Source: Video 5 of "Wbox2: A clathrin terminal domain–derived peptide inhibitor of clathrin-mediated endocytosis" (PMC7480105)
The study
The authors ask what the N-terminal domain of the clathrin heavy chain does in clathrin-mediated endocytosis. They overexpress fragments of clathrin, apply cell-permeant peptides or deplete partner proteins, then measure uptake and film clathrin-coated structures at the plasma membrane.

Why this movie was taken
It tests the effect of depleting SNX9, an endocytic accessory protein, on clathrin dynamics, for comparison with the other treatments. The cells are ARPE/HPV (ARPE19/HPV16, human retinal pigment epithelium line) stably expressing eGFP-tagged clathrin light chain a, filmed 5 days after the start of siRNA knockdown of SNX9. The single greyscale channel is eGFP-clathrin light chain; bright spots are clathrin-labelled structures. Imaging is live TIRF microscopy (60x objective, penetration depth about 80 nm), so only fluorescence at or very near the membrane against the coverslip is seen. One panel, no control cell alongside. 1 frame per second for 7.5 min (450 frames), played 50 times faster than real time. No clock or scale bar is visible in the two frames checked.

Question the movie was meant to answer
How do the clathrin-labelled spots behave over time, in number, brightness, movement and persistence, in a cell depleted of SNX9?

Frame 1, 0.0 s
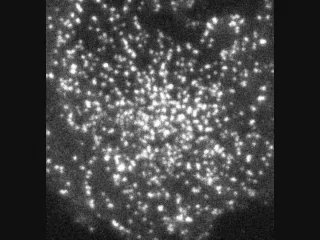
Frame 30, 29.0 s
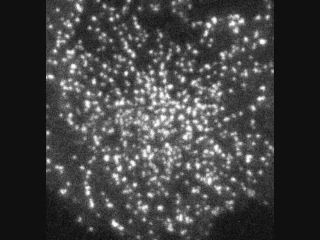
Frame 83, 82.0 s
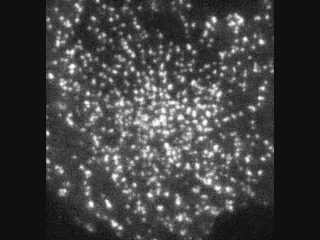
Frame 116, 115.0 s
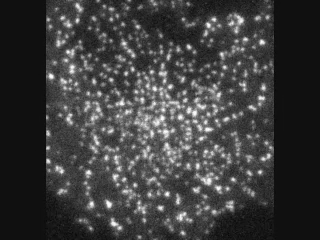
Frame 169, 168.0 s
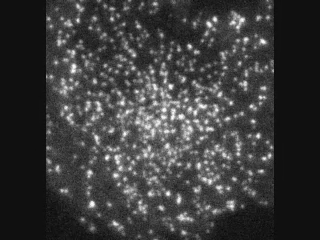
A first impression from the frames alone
Coats seem to be lost more slowly at every age, not only late in pit life. The notes give survival of starting coats as 87, 73, 58 and 40% at 29, 82, 168 and 449 s, against about 69, 36, 17 and 4% in the control film. Computed from those shares, the loss rate here falls from about 0.005 to 0.0013 per s, and in the control from about 0.013 to 0.005 per s. The ratio stays near 3 to 4 in each interval. A pure scission block should mainly spare old coats and leave early abortive loss unchanged. A roughly constant ratio suggests that early turnover is also slow, or that a global factor differs (temperature, cell state, adhesion). Inference from one film of each. Crowding and length-biased sampling of starting coats could also matter.

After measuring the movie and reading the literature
Coats persist longer, but not at every age
In one SNX9-depleted cell, clathrin coats present at the start disappear 3–4 times more slowly than in one comparison cell, but newly formed coats show no slower loss in their first 20 seconds (35 early losses counted), which points to stuck coats plus slowed maturation rather than a slowdown at every age.

What cannot be tested comes first: there is one SNX9-depleted film, no control-siRNA film, no recorded temperature that I found and no rescue. All claims concern one cell against one viral control cell (V1).

The observation is real. Starting coats survive at 0.88, 0.72, 0.60 and 0.42 at 29, 82, 168 and 446 s (n=440), against 0.69, 0.34, 0.17 and 0.04 in V1 (n=373). The loss ratio is 3.1 to 4.2 in each interval. Image correlation without tracking agrees. Dimming would shorten survival, and crowding the control does not lengthen it.

The inference from that ratio does not follow. Time since filming began is not coat age. Adding a frozen layer of spots to the control, leaving its moving coats unslowed, also made the cohort vanish 2.4-4 times more slowly in each interval.

The direct test follows coats born during filming, away from others. Loss per second at 5-10, 10-20, 20-80 and 80-320 s is 0.0235, 0.0109, 0.0068, 0.0042 in the SNX9-depleted cell and 0.0048, 0.0101, 0.0186, 0.0129 in control. Early loss is not slowed; loss from 20 s on is about a third of control.

So the reader is partly right. Slowing is not only late: a frozen pool with normal dynamics keeps loss after 20 s near 0.014-0.017, well above this cell. But 'every age' fails. A control slowed threefold at all ages gives early loss near 0.001 (0.005 when crowded) and 0.17 final survival.

The strongest rival combines a static pool with slowing at all ages. It fits survival fairly well and loss after 20 s, and misses on early loss: 0.0022 and 0.0040 at matched noise, 9 deaths against 35. A dimmer dynamic layer raises its 5-10 s loss to 0.0141 on 4 deaths, through flicker. The verdict therefore rests on 35 early deaths in one cell, and raised early loss is only suggested. In the AP2 pair, 10-20 s loss under TDD is below control, so unslowed early loss is not a general rule.

The source paper reports the substance: long-lived static pits in this video, and Fig. 6 shows nearly unchanged subthreshold structures, far fewer bona fide pits and median lifetime rising from about 56 to 88 s. It does not plot survival or loss by age. The nearest paper, in the same parent line with the same siRNA pool, lists fewer stabilised pits with longer lifetimes (column order inferred). Pattern: seen. Role of SNX9: untested here, already published elsewhere.

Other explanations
1. Uniform 3-fold slowing at every age (temperature, cell state, adhesion), no static pool. V1 slowed 3-fold with bleach and noise gives isolated 5-10 s loss 0.0006-0.0012 (0.0049 crowded) and start survival 0.17-0.175 at 446 s; V5 gives 0.0235 and 0.43. Under 3%.
2. Static pool plus uniform slowing. The strongest rival: fits survival and loss after 20 s, fails on early loss at matched noise (0.0022/0.0040 against 0.0235/0.0109), but a dim dynamic pool narrows the gap through flicker. About 15%.
3. Static pool alone with normal dynamics. Fits the cohort ratio, fails on newborn loss after 20 s. About 3%.
4. Pure late scission block. Loss is already lower at 20-80 s, and paper Fig. 6 shows fewer bona fide CCPs and slower clathrin recruitment. About 5%.
5. Crowding, swaps or bleaching make the slow loss. Crowded, bleached, noisy V1 keeps control survival. About 2%.
6. Mismatched control or cell-to-cell variation for the size of the effect: cannot be excluded; it bears on cause, not on the pattern in this cell.

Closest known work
Nearest: PMC7192580 (DASC, eLife 2020; opened at SNX9 and Table 1 passages). Same parent line, eGFP-CLCa, same two-siRNA SNX9 pool, 24 movies each. SNX9 row: down 33%, down 38%, down 64%, up 54%, which by header order I read as initiation, CCP%, CCP rate, median CCP lifetime: fewer coats stabilise, survivors live longer. Differs: classified tracks, not a cohort or loss by age.
PMC5481832 (opened): SNX9/18 depletion gives longer CCP lifetimes (60 s bins) and attenuated dynamics, rescued by siRNA-resistant SNX9; Cos7, double depletion.
PMC5927468 (opened): SNX9 knockdown lowers CCP initiation and raises median lifetime, distribution shifted right; H1299 Dyn1KO.
PMC2731173 (opened): short-lived pits and long-lived plaques coexist and conflating them misleads; not SNX9.
PMC7480105: source, opened.
Left as new: only the loss-by-age description of this one cell and the demonstration that a frozen pool mimics a constant ratio; no new biology.

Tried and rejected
Unregistered image correlation was non-monotonic in V5 (0.677 at 300 s, 0.772 at 445 s); registration largely removes this. First registration call failed on a library argument. All-births loss rates are not primary evidence: frozen layers inflate early loss to 0.0157-0.0267 through re-detection, against 0.0406 in V5. Earlier view that the static pool could explain most of the result without slowing was rejected by a check. My first-draft statement that the reader's refutation criterion was met is withdrawn: it asks for replicate cells, and loss slows from 20 s, not only late. Low-amplitude simulations leave few isolated births (60-134), so their early rates rest on 1-6 deaths per bin. Searches found no loss-by-age analysis for SNX9 depletion.

